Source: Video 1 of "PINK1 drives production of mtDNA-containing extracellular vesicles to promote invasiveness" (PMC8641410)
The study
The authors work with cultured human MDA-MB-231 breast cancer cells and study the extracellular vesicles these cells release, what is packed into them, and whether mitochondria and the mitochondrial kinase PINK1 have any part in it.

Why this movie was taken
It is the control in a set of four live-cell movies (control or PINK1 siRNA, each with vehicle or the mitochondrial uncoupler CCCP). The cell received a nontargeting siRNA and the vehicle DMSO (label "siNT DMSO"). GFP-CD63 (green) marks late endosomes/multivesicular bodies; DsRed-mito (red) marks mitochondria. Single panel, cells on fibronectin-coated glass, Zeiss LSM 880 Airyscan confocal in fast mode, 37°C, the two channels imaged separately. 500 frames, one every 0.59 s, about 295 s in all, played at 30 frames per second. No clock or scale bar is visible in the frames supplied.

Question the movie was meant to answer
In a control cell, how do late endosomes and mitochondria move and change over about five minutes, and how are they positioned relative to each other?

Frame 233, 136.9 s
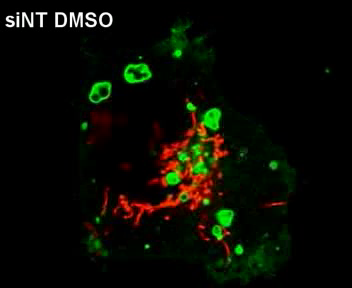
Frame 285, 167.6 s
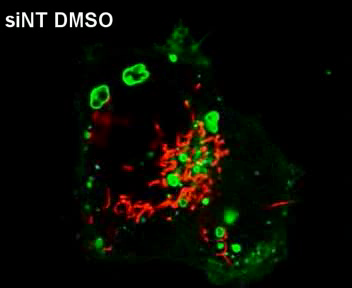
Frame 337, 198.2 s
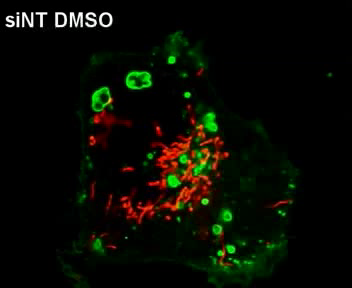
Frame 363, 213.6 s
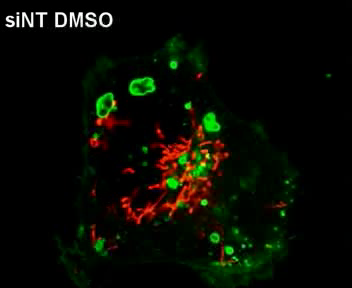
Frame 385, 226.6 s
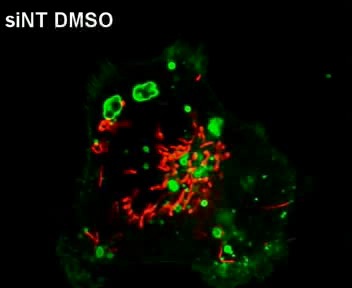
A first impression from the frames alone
Candidate mitochondrial division at a tubule end long occupied by a CD63 endosome, with a short daughter near the margin. Seen: a small CD63 endosome stays on this tubule end from about 63 to 137 s. At 151-159 s the end breaks into short pieces with CD63 spots at the tip. At 167.6 s one short rod lies in line with the tubule and a second lies farther out. A rod, probably the outer one, is farther from the tubule at 176 s and stays near the margin in the later frames, where it ends lying along the edge. Known: in other cells, late endosomes or lysosomes often mark mitochondrial division sites, and peripheral division can release small daughters. Inference: the notes treated the gap and the late marginal mitochondrion separately, but they may be parent and product of one division beside the endosome. A rod rising into focus would look similar.

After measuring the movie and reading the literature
Outer mitochondrial rod predates supposed division of tubule end
In the one event examined, the small mitochondrion that ends up near the cell edge was already a separate, blurred piece by about 130 s, so it does not appear to have broken off the endosome-capped tubule end at 137-168 s as first proposed.

The movie has one focal plane and no marker of division, so depth, matrix continuity and mechanism are untested. What follows concerns 1 event in 1 cell.

The reader saw a mitochondrial tubule end that had long carried a small CD63 endosome, then two short red pieces at 167.6 s, and proposed that the end divided and sent a daughter to the margin. The sightings are mostly right; the history joining them is not.

The endosome sits at or beside the end from about 62 to 138 s. The outer rod is real, sharp from 166 s and traceable near the retracting margin almost to the end.

But the rod does not first appear then. Brightened red frames show a soft patch that can be followed in 80 of 80 frames from 221 to 300. Its link to the tubule is below half its own brightness in 61 of 61 frames from 222 to 282, 11 of them before 137 s; the same measure reads 1.0 along an intact shaft and 0.01 for the sharp rod. The patch is broad and dim, then becomes small and bright, as on returning to focus. The piece was already apart at about 130 s, which is the reader's own refuting condition.

Earlier, the patch leads to a small piece beside the shaft. This appears as a blur at 82-84 s, looks mostly apart at 86-100 s, looks joined in 22 of 26 frames at 100-115 s, and leaves at 128-130 s. Fusion and overlap cannot be told apart. At departure the small endosome is 8-9 px away and the nearest CD63 edge is a large body at 4.5-5 px.

Some measurements go the other way. In its dimmest frames the patch keeps a link of up to 0.39, and its summed signal triples on sharpening. The tip bead does thin from its shaft: below a quarter in 10 of 42 frames while the endosome lies alongside, recovering, then in 20 of 44 frames at 151-176 s. Its link never reaches background through frame 300, but constriction or division of that bead is not excluded. It would not make the outer rod, which coexists with it.

The source paper counts contacts and leaves out crowded perinuclear ones; it does not discuss division. In HeLa cells, lysosomes mark over half of divisions, yet only 3 of 100 three-way contacts end in one. A long contact without division is ordinary.

Conclusion: the proposed parent-and-daughter event is most likely an illusion of focus (about 0.9). Nothing new remains.

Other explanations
1. Division of the tip beside the CD63 endosome releases the outer rod at 137-168 s. For: the link to the tip bead thins (below 0.25 in 10 of 42 frames at 194-235 with the endosome alongside, 20 of 44 at 257-300). Against: the rod is already apart and the bead is still present. About 0.03.
2. A side branch of the same tubule splits off at about 128 s. For: looks joined in 22 of 26 frames at 171-196. Against: looked mostly apart earlier (19 of 25 frames at 146-170) and arrived from a blur at 82-84 s, so overlap or contact is enough. About 0.3 that matrix was ever continuous; untested. The nearest CD63 edge at release is a large MVB 4.5-5 px away, the small endosome 8-9 px, so there is no clear endosome mark.
3. A different mitochondrion rises into focus at 166 s. For: dim spell at 246-256. Against: unbroken position track. About 0.07; also fatal to the tip reading.
4. Video compression. Block edges are visible, but the blur persists across key frames with and without smoothing. About 0.02.
Separate question: the tip bead may itself constrict or divide from the shaft. Not excluded, and not the proposed parent-daughter event.

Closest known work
Nearest opened: PMC8429648. In HeLa, endolysosomes mark 43/73 divisions, but only 3/100 three-way ER-lysosome-mitochondrion contacts end in division. Same: endolysosome on a mitochondrion. Differs: other cells and marker, ER imaged, and here no division is shown. Nothing is left as new.
PMC3359327 (opened): fusion-then-fission and other paired events in HeLa and MEF; matrix mixing tested there, not here.
PMC10998583 (opened): thin tails pulled out and detached, 6-14% of natural fissions; no tail detachment shown here.
PMC8641410 (source, opened): contact counts.
Wong 2018 and Kleele 2021 are recalled leads only; title searches did not return them.

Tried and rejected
First backward tracker jumped onto the shaft before about frame 210; replaced by masked tracks. Tip measure after frame 301 failed and was dropped. Red outlines around CD63 structures were not counted as mitochondria because they follow the green edges. The object census is a rough guide only. Whole-field sharpness changes modestly (0.89-1.33, rising late), so local depth movement is favoured but a small stage focus drift is not excluded.

